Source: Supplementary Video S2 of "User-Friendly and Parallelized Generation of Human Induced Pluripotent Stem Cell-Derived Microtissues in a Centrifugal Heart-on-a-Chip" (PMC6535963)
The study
The authors build a microfluidic chip whose dog bone-shaped chambers are filled with heart muscle cells by centrifugation. They culture the small tissues under medium perfusion and measure their motion from bright-field video with optical flow software (OpenHeartWare).

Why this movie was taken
It is the early time point, day 2 after cell seeding, for following tissue formation in culture. The cells are cardiomyocytes derived from the human iPSC line GM25256; no drug or dye is mentioned for it. Both upper panels show the same bright-field view of the chamber shaft (about 150 µm wide, long axis vertical). One panel, probably the right, is likely to carry arrows for computed local displacement (the paper describes such overlays; none are visible in the first and last frames). The lower graph plots spatially averaged speed (µm/s) against time (s), and a red dot marks the current time. Video was recorded at 17 frames per second; the dot runs from 0 to about 7.4 s. Scale bar 150 µm.

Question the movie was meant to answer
Does the tissue move at day 2, and if so, where, in what direction and with what timing?

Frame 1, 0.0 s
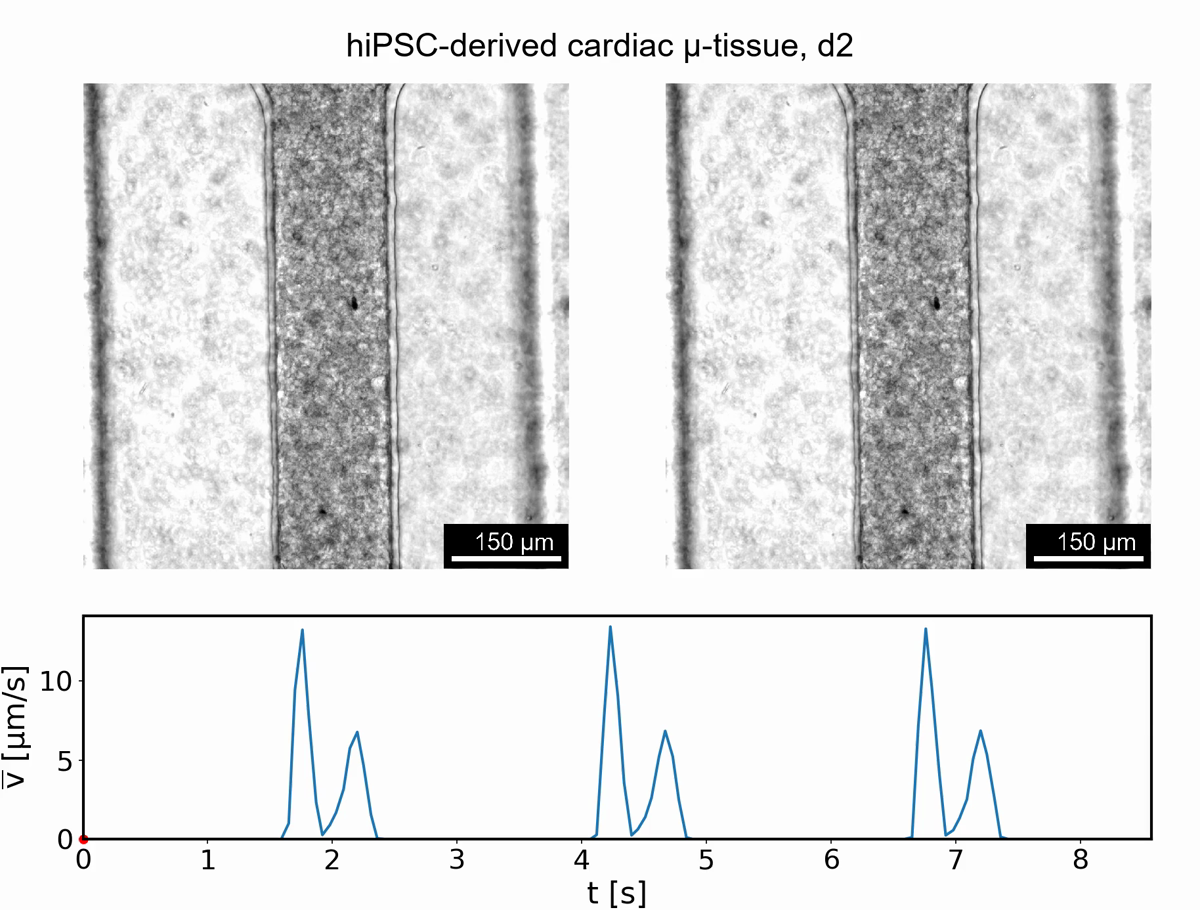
The shaft holds a young heart muscle microtissue, made of human iPSC-derived cardiomyocytes packed in by centrifugation two days earlier. The cells already form a dense, continuous mass in which single outlines are hard to follow, with only small bright gaps along the walls. Bright-field contrast cannot show whether sarcomeres are aligned or cells electrically joined.

From other work, such immature cardiomyocytes depolarise spontaneously. The action potential spreads through gap junctions, calcium enters through L-type channels and triggers further release from the sarcoplasmic reticulum, and myosin then pulls on actin. Pumping calcium back into the reticulum and out of the cell lets the muscle relax. The movie asks whether two days suffice for cells to recover from dissociation and re-couple well enough to move as one tissue, and in which direction.

At this moment the tissue is at rest, in diastole: the marker sits at zero speed and no displacement arrows appear over the cells. The precomputed trace indicates three beats about 2.5 s apart, roughly 24 per minute. Each has a fast peak near 13 µm/s, probably shortening, then a slower one near 7 µm/s, probably relaxation. Speed has no sign, so the images must confirm that assignment.

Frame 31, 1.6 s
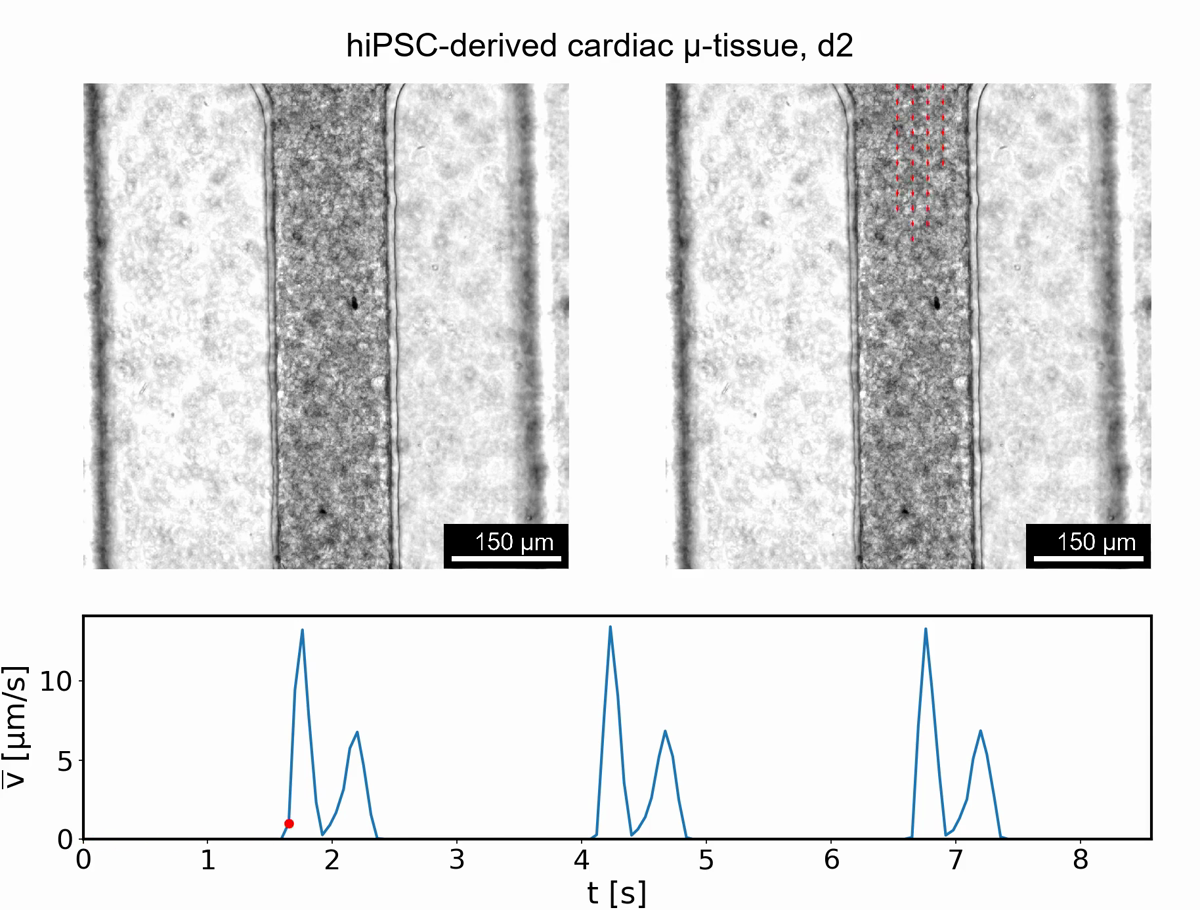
The tissue is at the very end of diastole and its first beat is being launched. Cells still lie at their resting position here; the mean speed of about 1 µm/s and the marks describe the roughly 0.1 s that follows, so onset falls just after 1.7 s. Until then, slow pacemaker depolarisation was probably bringing some cells to threshold, and calcium now lets myosin engage actin.

The first cells to move lie in the core of the shaft, within about 200 µm of its widening end. They start away from that end, by about 0.3–0.6 µm, while cells beside the walls stay put, probably because adhesion or friction holds them back. This direction argues against a pull from the wide chamber; shortening of the upper-core tissue itself toward mid-shaft fits better.

This patch need not be the pacemaker. In control iPSC-cardiomyocyte sheets, excitation travels at about 9–11 cm/s [PMC7844414] and would cross this field within one 55 ms frame.

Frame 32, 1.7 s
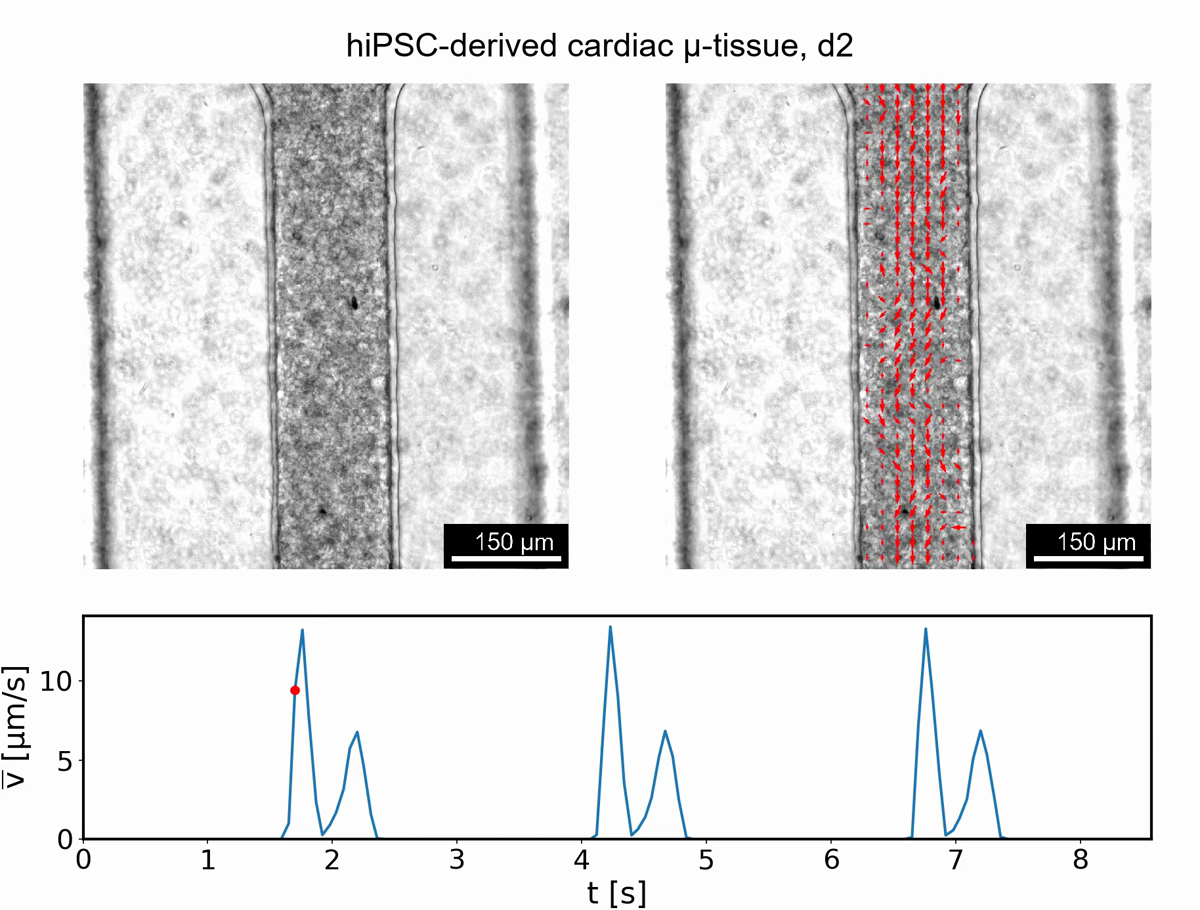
The tissue goes from a few stirring cells to moving as one along the shaft, at a mean of about 9 µm/s over the coming 0.1 s and still accelerating, probably while rising calcium recruits more cross-bridges. Within one 55 ms frame, marks cover the whole visible length. This fits gap-junction spread too fast to resolve here, though passive mechanical pulling could also recruit cells: the upper core leads by roughly 10–30 ms, tissue just past mid-shaft is last, and the far end is not later than that, so this is not one simple wave along the shaft.

Most core cells move along the long axis, away from the widening end, so they are probably drawn toward a contracting region farther along the shaft or beyond view. Upper cells move somewhat faster than mid-shaft ones, so the tissue between them is shortening, while mid-shaft cells are also deflected sideways, suggesting uneven force or attachment.

Cells at the walls now move too, but only slightly, supporting restraint by adhesion or friction. Coherent motion does not by itself show aligned sarcomeres.

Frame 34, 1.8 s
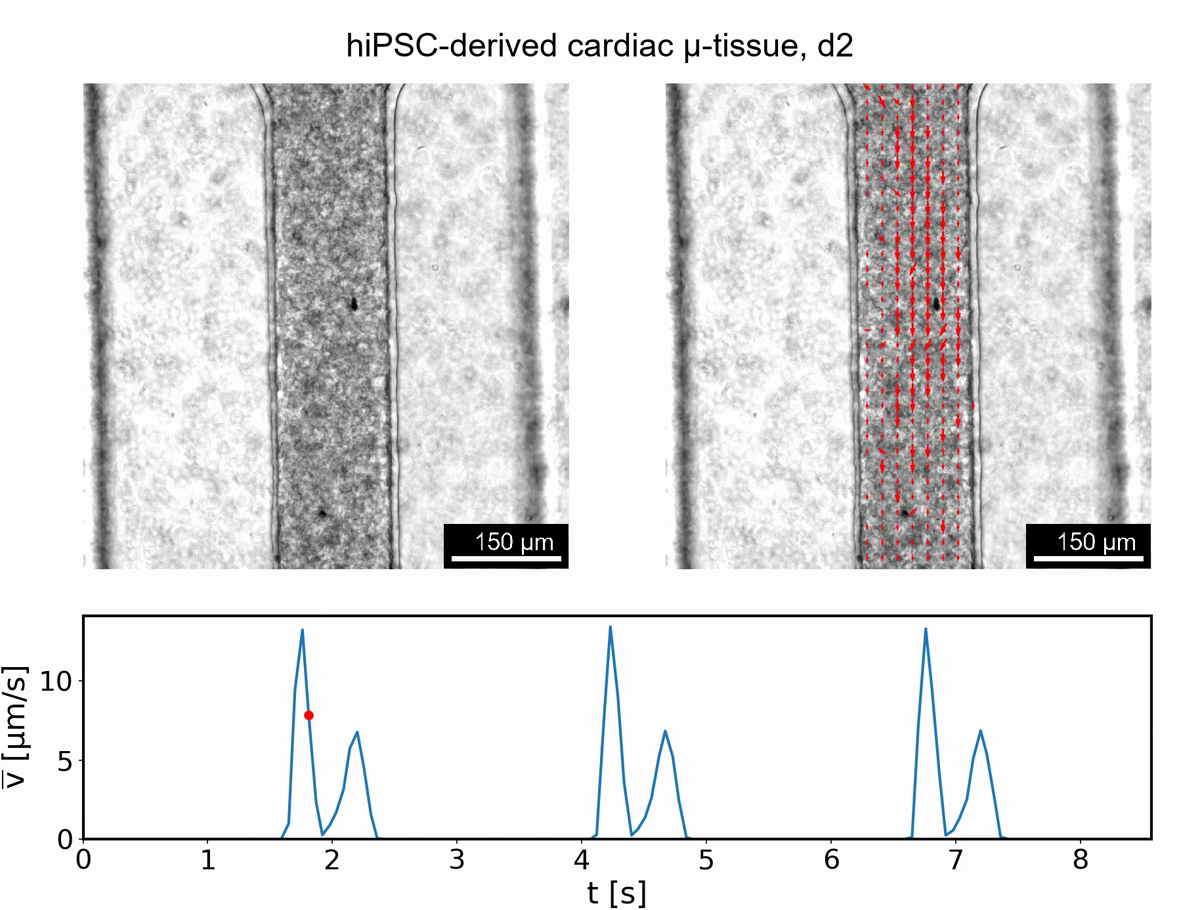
The tissue is in the middle of its inward stroke: the fastest motion, about 13 µm/s, gives way to about 8 µm/s while most core cells still travel away from the widening end. The slowing is therefore not yet relaxation. Peak speed is not peak force; cross-bridges are probably still pulling, but increasingly against stretched neighbours, matrix and wall attachments. Core cells have now moved about 1.5 µm and wall-side cells about 0.35 µm, roughly 0.9 µm on average.

Near peak speed, cells closer to the walls were drawn in more strongly. They now slow first, leaving the fastest motion in the core, which again fits restraint by adhesion or friction.

Cells at the far end of the view have also slowed more than those in the upper and middle core, so tissue between them is probably shortening along the shaft. The oblique mid-shaft marks have largely straightened, but the cells there do not spring back: they keep most of a sideways offset of about 0.35 µm, so a real local bend has formed early in the stroke. A return stroke must still confirm that the second peak is relaxation.

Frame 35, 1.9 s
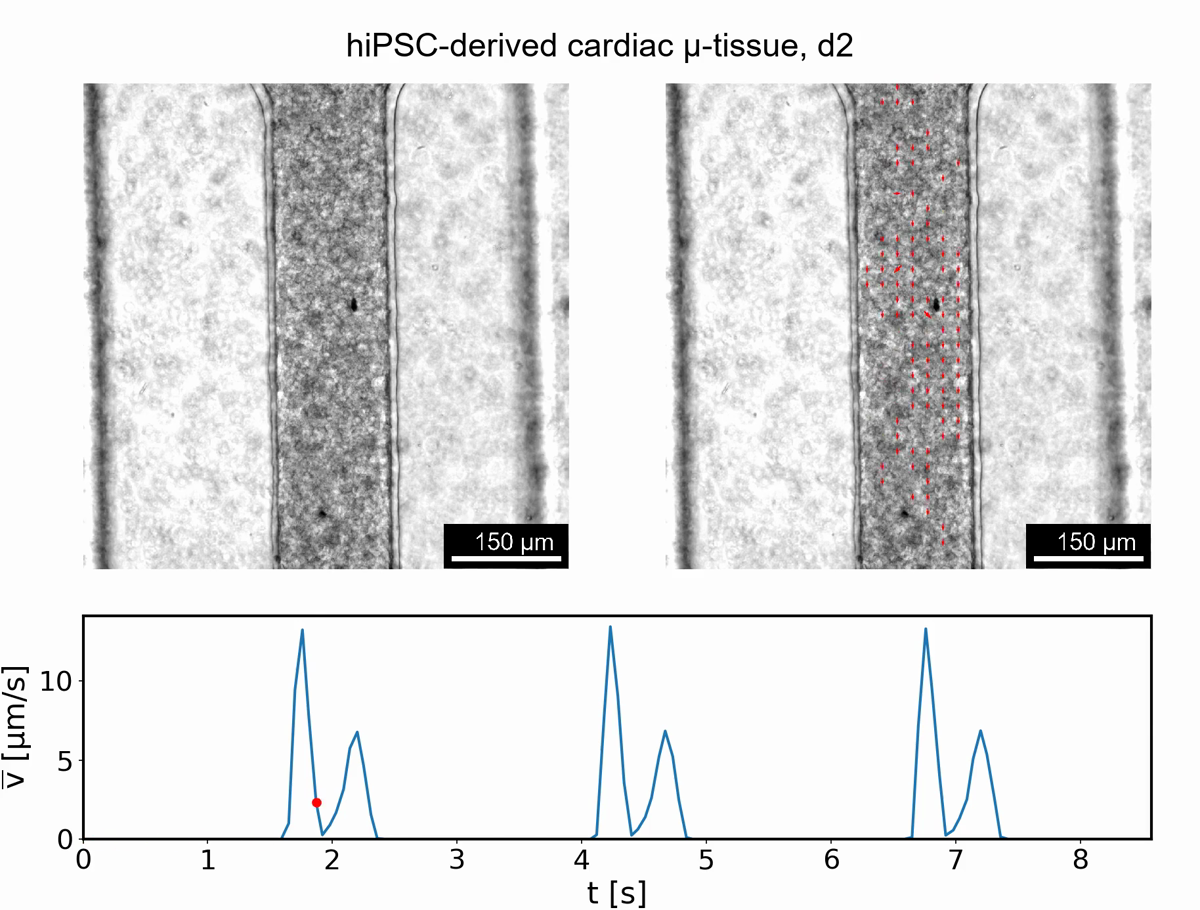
The tissue is approaching the end of its inward stroke, about 0.2 s after the trace first rises. Mean speed has dropped to about 2 µm/s, and cells have moved about 1.5 µm on average, 2.3 µm in the core, some 85% of the full stroke. Contractile force is probably now nearly balanced by stretched neighbours, matrix and wall attachments. Calcium may already be falling as SERCA returns it to the sarcoplasmic reticulum, but little motion does not mean little force.

The tissue does not stop everywhere at once. Many mid-shaft cells still creep away from the widening end, while many cells near that end have slowed below the threshold for a mark, although they too are still edging inward and none is clearly turning back. Cells along one wall keep moving at mid-shaft by up to 0.8 µm while those at the opposite wall have mostly stopped, so my earlier picture of the core outlasting both walls was too simple: attachment or local force is probably uneven across the shaft.

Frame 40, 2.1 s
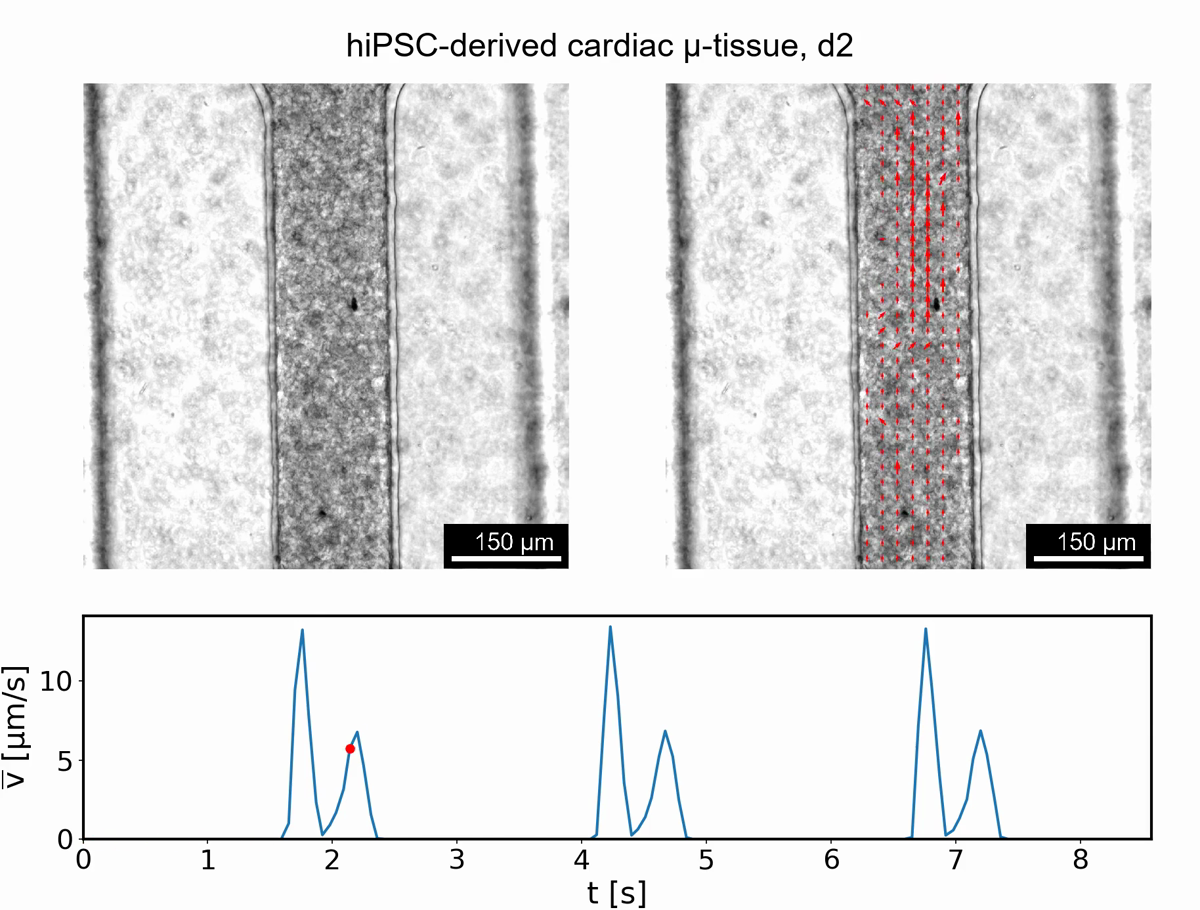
The tissue has begun to relax. After pausing for about one frame between 1.9 and 2.0 s, its cells reversed and now travel toward the widening end, which confirms the second peak as the return stroke. Speed has climbed to nearly 6 µm/s over about 0.2 s, roughly twice as long as the contraction upstroke took. Cross-bridges are probably detaching gradually as SERCA and the sodium-calcium exchanger clear calcium, letting stretched cells, matrix and wall attachments recoil. Continued pull from cells in the wide chamber cannot be excluded.

The first clear return appeared in the core from mid-shaft upward; the far end followed, and core cells just past mid-shaft lag most. Cells between mid-shaft and the widening end now move fastest, so the tissue that had shortened there is re-lengthening. Cells near the walls again lag. Oblique motion has returned at mid-shaft because the sideways offset built up in contraction is unwinding, and it is already more than half undone while only about a sixth of the mean inward displacement has been recovered. A persistent local difference in attachment or stiffness is therefore likely.

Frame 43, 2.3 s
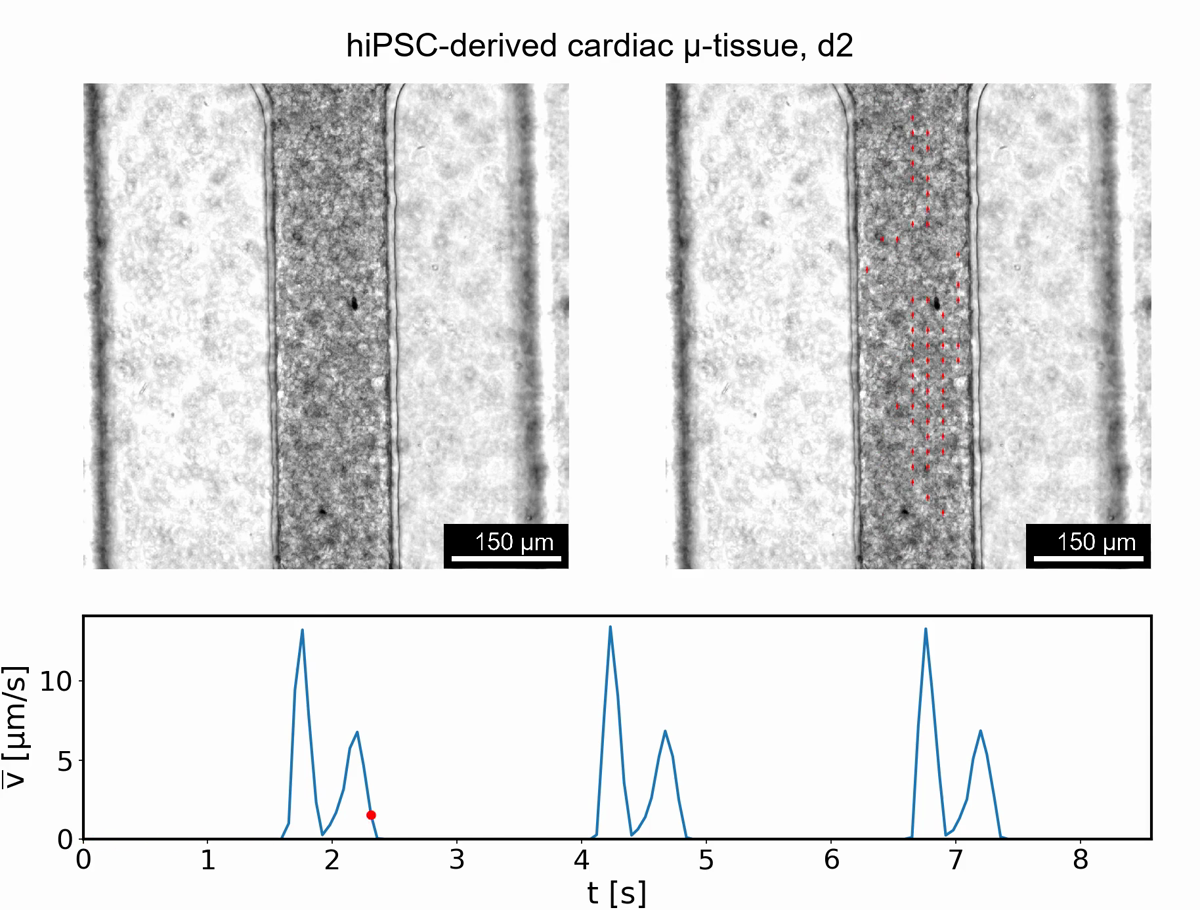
The tissue is finishing relaxation: its return toward the widening end peaked near 7 µm/s at 2.2 s, about half the peak contraction speed, then fell to about 1.5 µm/s. Recoil probably fades as stretched matrix, neighbours and wall attachments unload and few cross-bridges still resist.

The return is uneven. Core cells nearer the widening end led, while those just past mid-shaft return roughly 0.04–0.05 s later in the core and are now the fastest left, off-centre toward one wall. Cells at the far end are not delayed in this way, so this is a local lag rather than a wave along the shaft. It is also much slower than conduction known from other iPSC-cardiomyocyte sheets, and more likely reflects viscoelastic recoil or regional differences in calcium clearance. The oblique mid-shaft motion has gone because the sideways offset is already fully undone, ahead of the lengthwise return.

Return travel is about 70% of inward travel. The remaining 0.5 µm or so, on average, means that cells are not yet back at rest.

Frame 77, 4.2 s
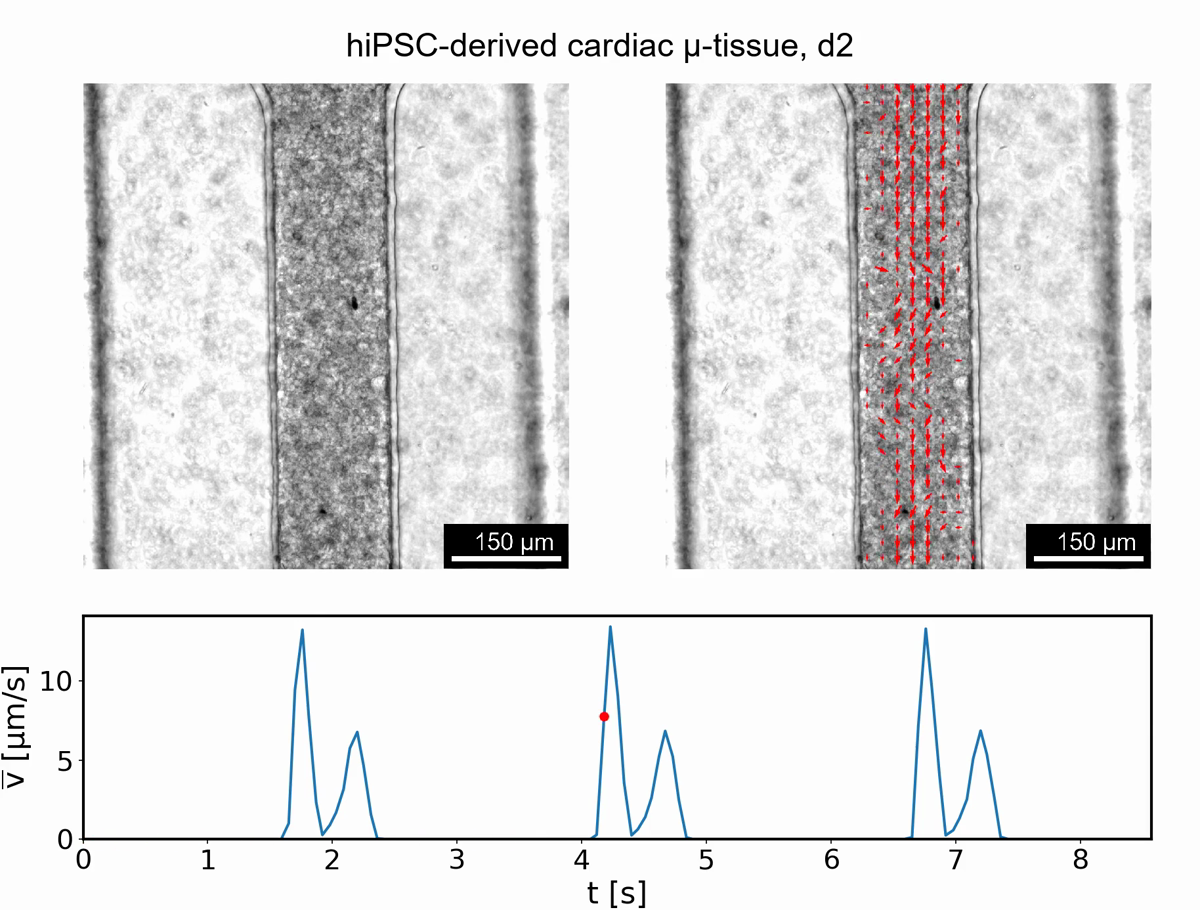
The tissue is contracting again after about 1.7 s of diastole in which the speed trace reads zero. Pacemaker cells, whose location remains unknown, were probably depolarising slowly back to threshold while calcium stores refilled. This second beat began near 4.1–4.2 s, about 2.5 s after the first, and mean speed is already near 8 µm/s on the upstroke. Such regular timing without any mentioned stimulus fits spontaneous pacing.

The cells repeat the first beat's pattern: the core moves away from the widening end, fastest in its upper part, while cells beside the walls barely follow. Oblique, slower motion also returns at the same mid-shaft level, favouring a lasting difference in attachment, stiffness or force there. Core cells beyond this zone again move faster, so the tissue just past it is probably stretched rather than shortening.

Diastole was not perfectly still. Core cells ended the first beat about 0.35 µm short of rest and crept back over roughly the next second, too slowly for the trace, which fits slow viscoelastic recovery or a fading residue of cross-bridge force.

